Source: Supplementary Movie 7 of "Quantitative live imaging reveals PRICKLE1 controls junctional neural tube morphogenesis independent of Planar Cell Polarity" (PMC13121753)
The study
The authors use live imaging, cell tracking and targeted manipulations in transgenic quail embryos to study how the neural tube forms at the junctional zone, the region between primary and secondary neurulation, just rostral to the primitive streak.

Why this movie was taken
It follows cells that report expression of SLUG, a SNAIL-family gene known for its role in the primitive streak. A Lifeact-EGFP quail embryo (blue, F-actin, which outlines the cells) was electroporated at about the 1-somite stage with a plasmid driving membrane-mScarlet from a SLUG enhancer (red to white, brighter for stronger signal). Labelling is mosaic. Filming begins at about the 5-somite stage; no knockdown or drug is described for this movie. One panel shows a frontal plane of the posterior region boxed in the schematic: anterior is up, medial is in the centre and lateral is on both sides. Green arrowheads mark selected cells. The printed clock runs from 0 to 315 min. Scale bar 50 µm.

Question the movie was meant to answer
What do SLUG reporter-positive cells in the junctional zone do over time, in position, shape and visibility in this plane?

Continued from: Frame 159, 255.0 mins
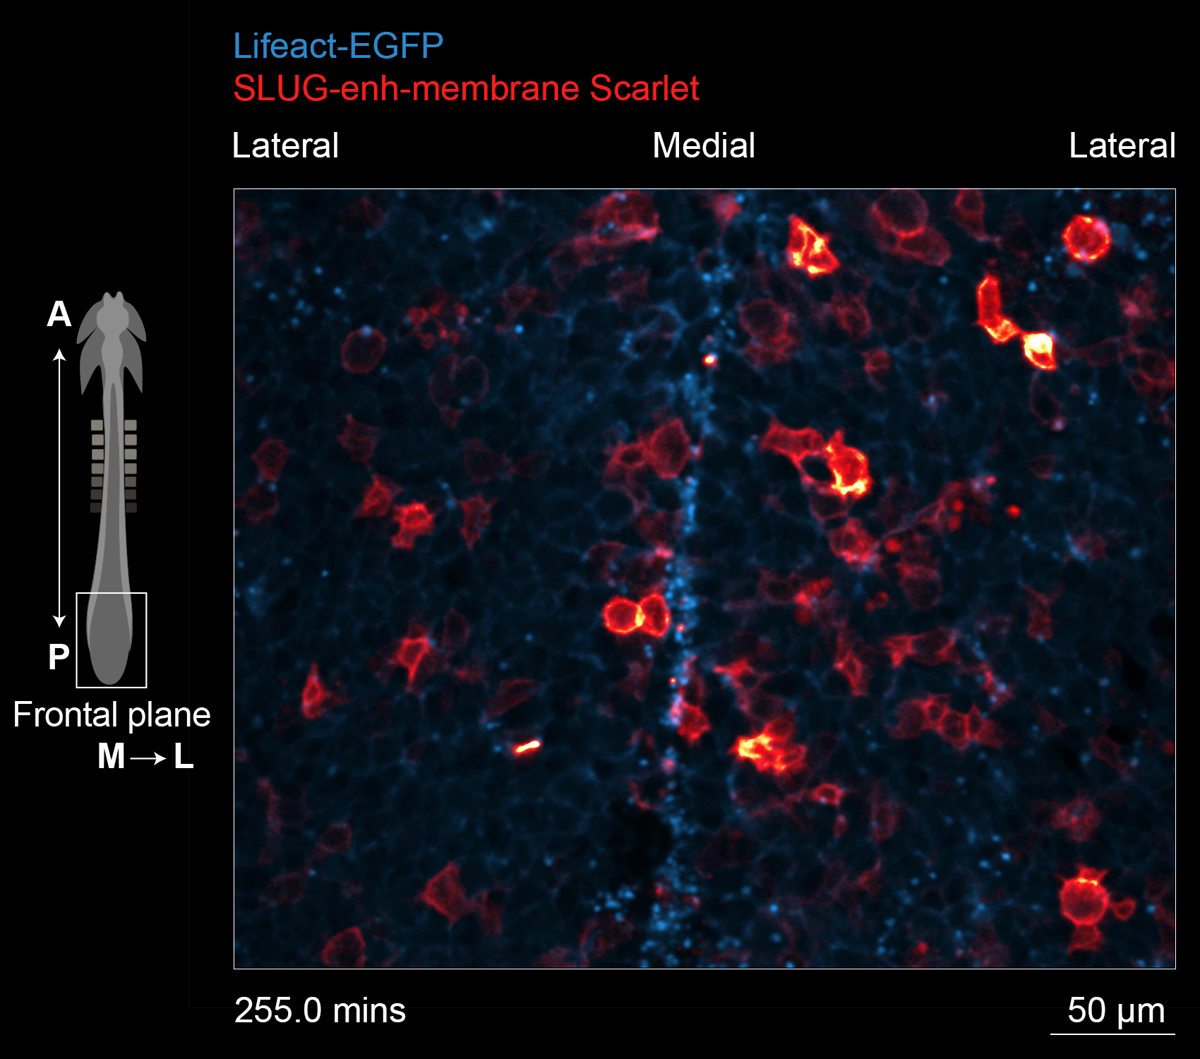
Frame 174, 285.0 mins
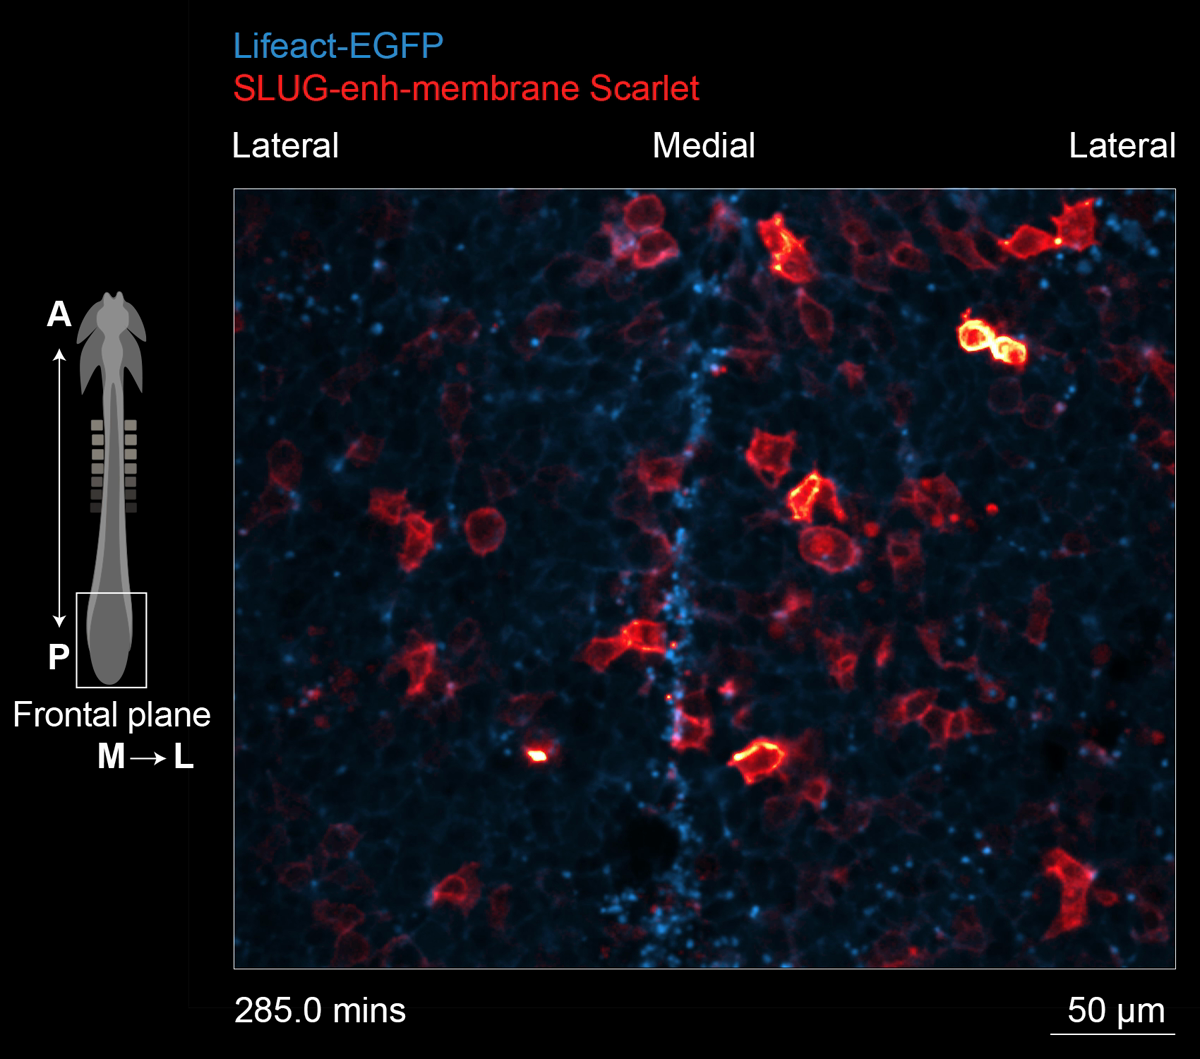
Convergence is now clearly slowing. Labelled cells on one flank close on the midline by a median of about 6 µm in 30 min, with a few bright ones reaching 10 µm or more, and those opposite by mostly under 5 µm, less than half the rate around 200 min. Cells at comparable distances slow on both flanks, so this is a change in the tissue and not just fewer cells far out; the cause, exhaustion of the inflow or declining embryo health, is not shown.

The two daughters born beside the actin line are settling back into the sheet and meeting the midline unequally. Within 15 min both lose their mitotic roundness; the medial one now abuts the line while its sister narrows to a wedge behind it, so the pair seems to be re-entering the arrival sequence, though neither has left this plane.

Loss does not follow arrival on a fixed schedule: the compact cell across the line has neither shrunk further nor vanished. Farther anterior, a small cluster near the line dwindles to one dimmer, smaller profile, and the persistent mScarlet point has nearly faded. On the flank of the new daughters, the shrunken brightest cell briefly appears as two bright pieces at 270 min, then as one again, so it may be fragmenting or folding through the plane.

The very bright anterior daughters are adjoining again. The two rounded lateral cells appear to have divided, and new rounding on both flanks suggests continued mitosis.

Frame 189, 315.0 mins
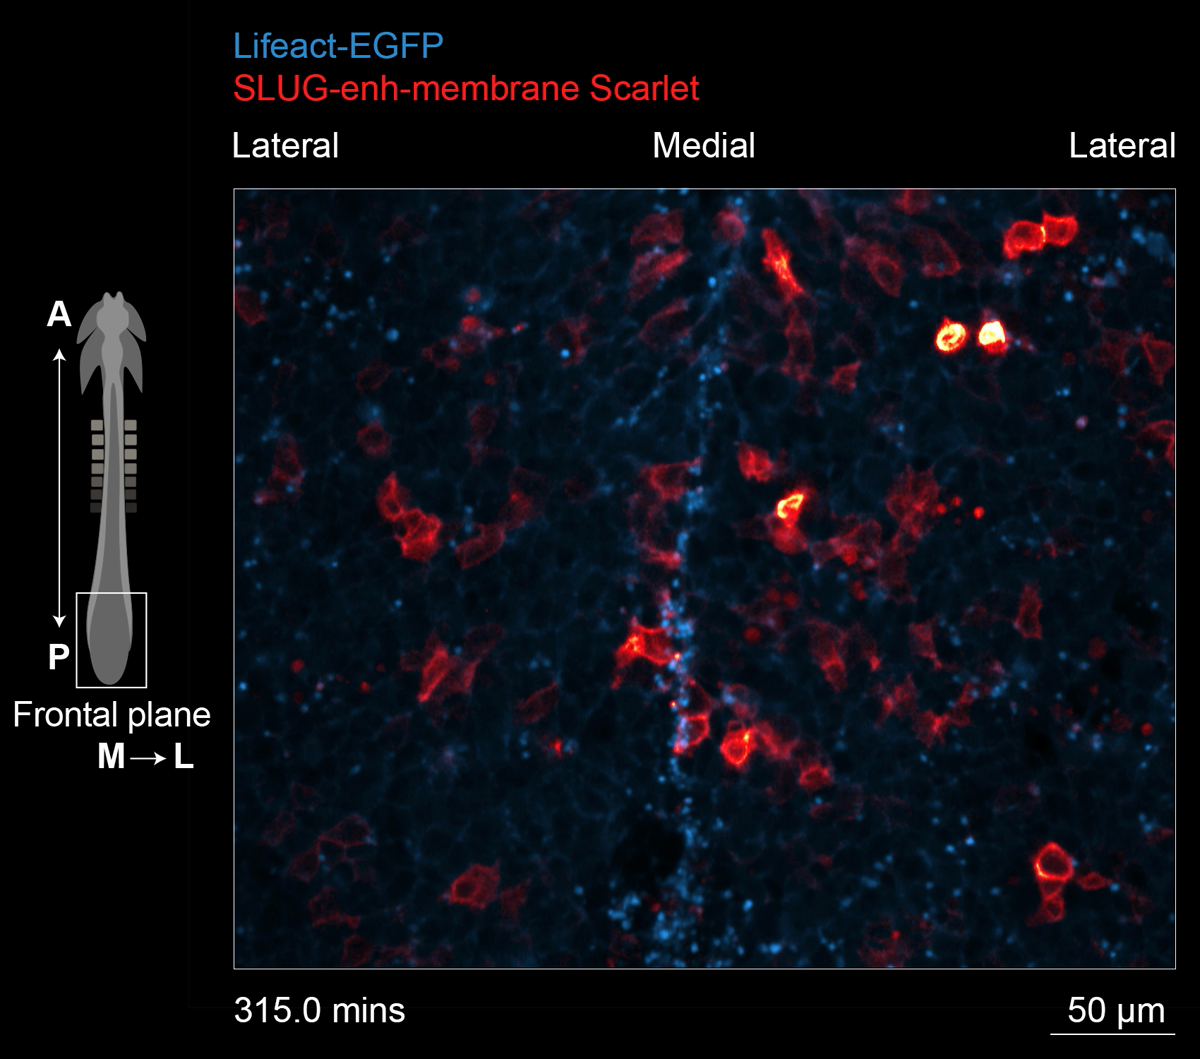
The SLUG reporter-positive sheet is still creeping toward its midline at the end of filming, by a median of about 4-5 µm in 30 min, roughly a third of its peak rate. Some labelled cells also shrink well before arriving. On one flank, the very bright cell about 55 µm from the actin line, already small, thins to a streak and then to a faint point, still about 50 µm out. Body loss is therefore not exclusive to the midline; early ingression, death or a change in sectioned depth are all possible.

Two bright cells on the opposite flank close by about 10 µm and contract to compact profiles 20-40 µm from the line. Reporter signal falls across the whole field in this interval, so some of this apparent shrinkage may be dimming. The midline-born daughters now form one irregular profile, while the compact cell across the line persists. Anteriorly, labelled cells become slender and slant toward the midline, perhaps stretched by convergence. Farther out, the very bright pair separates again and a posterior cell rounds up. Solid round mScarlet bodies persist laterally on the flank that held the marked cells, probably fragments of dead cells.

Overall, these cells converge, often divide, shrink asynchronously and frequently disappear, mostly at the midline. That supports midline ingression, although this plane cannot reveal their destination.

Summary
The junctional zone behaves as a converging cell sheet that appears to lose cells at its midline. At 0 min, SLUG reporter-positive cells are mostly angular and packed among their neighbours on both flanks; the five marked cells lie about 35-85 µm from the midline. Through 60 and 120 min they approach from both sides, faster the farther out they lie (about 2 µm per 15 min near the midline, 5-9 µm beyond 60 µm), many keeping local order, so collective tissue movement probably carries them. Their outlines narrow asynchronously, sometimes re-expanding, and several round up and divide on the way.

The most posterior marked cell reaches the midline by about 90 min, is almost gone by 120 min and is absent by 135 min. The other four narrow at or near the midline, and no distinct marked body remains by 210 min, though one arrowhead does. Meanwhile, patchy midline F-actin becomes a nearly continuous line by 165 min, without clearly thinning. Convergence slows after about 225 min, to roughly a third of its peak by 315 min, with some cells persisting beside the line. Apical constriction followed by ingression is the likeliest mechanism, but SLUG's role is untested here.

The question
Partly answered. Reporter-positive cells move medially, change shape individually and often disappear from this plane at or beside the midline. The 0, 60, 90 and 120 min frames show approach and narrowing; 120-135 min show the first marked loss, and 165-210 min the other four. The 225-315 min frames show slower arrival, with persistence, division and some shrinkage away from the midline.

Ingression fits best, because losses cluster at the midline while most lateral cells stay sharp. The final collapse of marked cells takes roughly 30-60 min, similar to the 25-90 min and asynchronous, pulsed constriction reported for mouse primitive-streak ingression (PMC10171865). A companion movie of the study tracks cells in transverse view, with long tracks concentrated medially and reaching deeper over time. In this movie, a single plane cannot show where bodies go, separate apical constriction from sectioning at another depth, or test whether SLUG is required; in earlier chick work, Snail2 knockdown blocked ingression at the streak and ectopic Snail2 caused delamination (PMC3256632). Mosaic labelling without a control reporter also leaves open whether negative cells behave alike.

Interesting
First, reporter-positive cells divide during approach, and one divides beside the midline at 240-255 min. SLUG-enhancer activity therefore seems compatible with proliferation, perhaps replenishing departing cells. I am confident of division, unsure of its purpose; blocking mitosis while tracking both daughters' depth would test it.

Second, the brightest lateral cell shrinks over more than four hours while carried from about 120 to 50 µm from the midline, appears as two pieces at 270 min and is a faint point by 315 min. Separately, solid round bodies about 6 µm across lie far lateral on the other flank from 135 min. Either could reflect cell death, and the bright cell could instead be ingressing early or shifting in depth. Confidence in the shrinkage is good, in its cause low; 3D imaging with a caspase reporter and an apical marker would separate these.

Third, mScarlet puncta sit on the midline actin after nearby bodies vanish, but they are poor evidence for lingering apices. One was already a free point about 15 µm from the midline at 0 min, was carried in, and lasts to 315 min; the point next to the lost marked cell predates its loss and fades between 165 and 195 min. Shed membrane is now the likelier origin, with moderate confidence; photoconverting single cells and imaging through depth, with ZO-1 staining, would show whether any apex stays connected to a body.

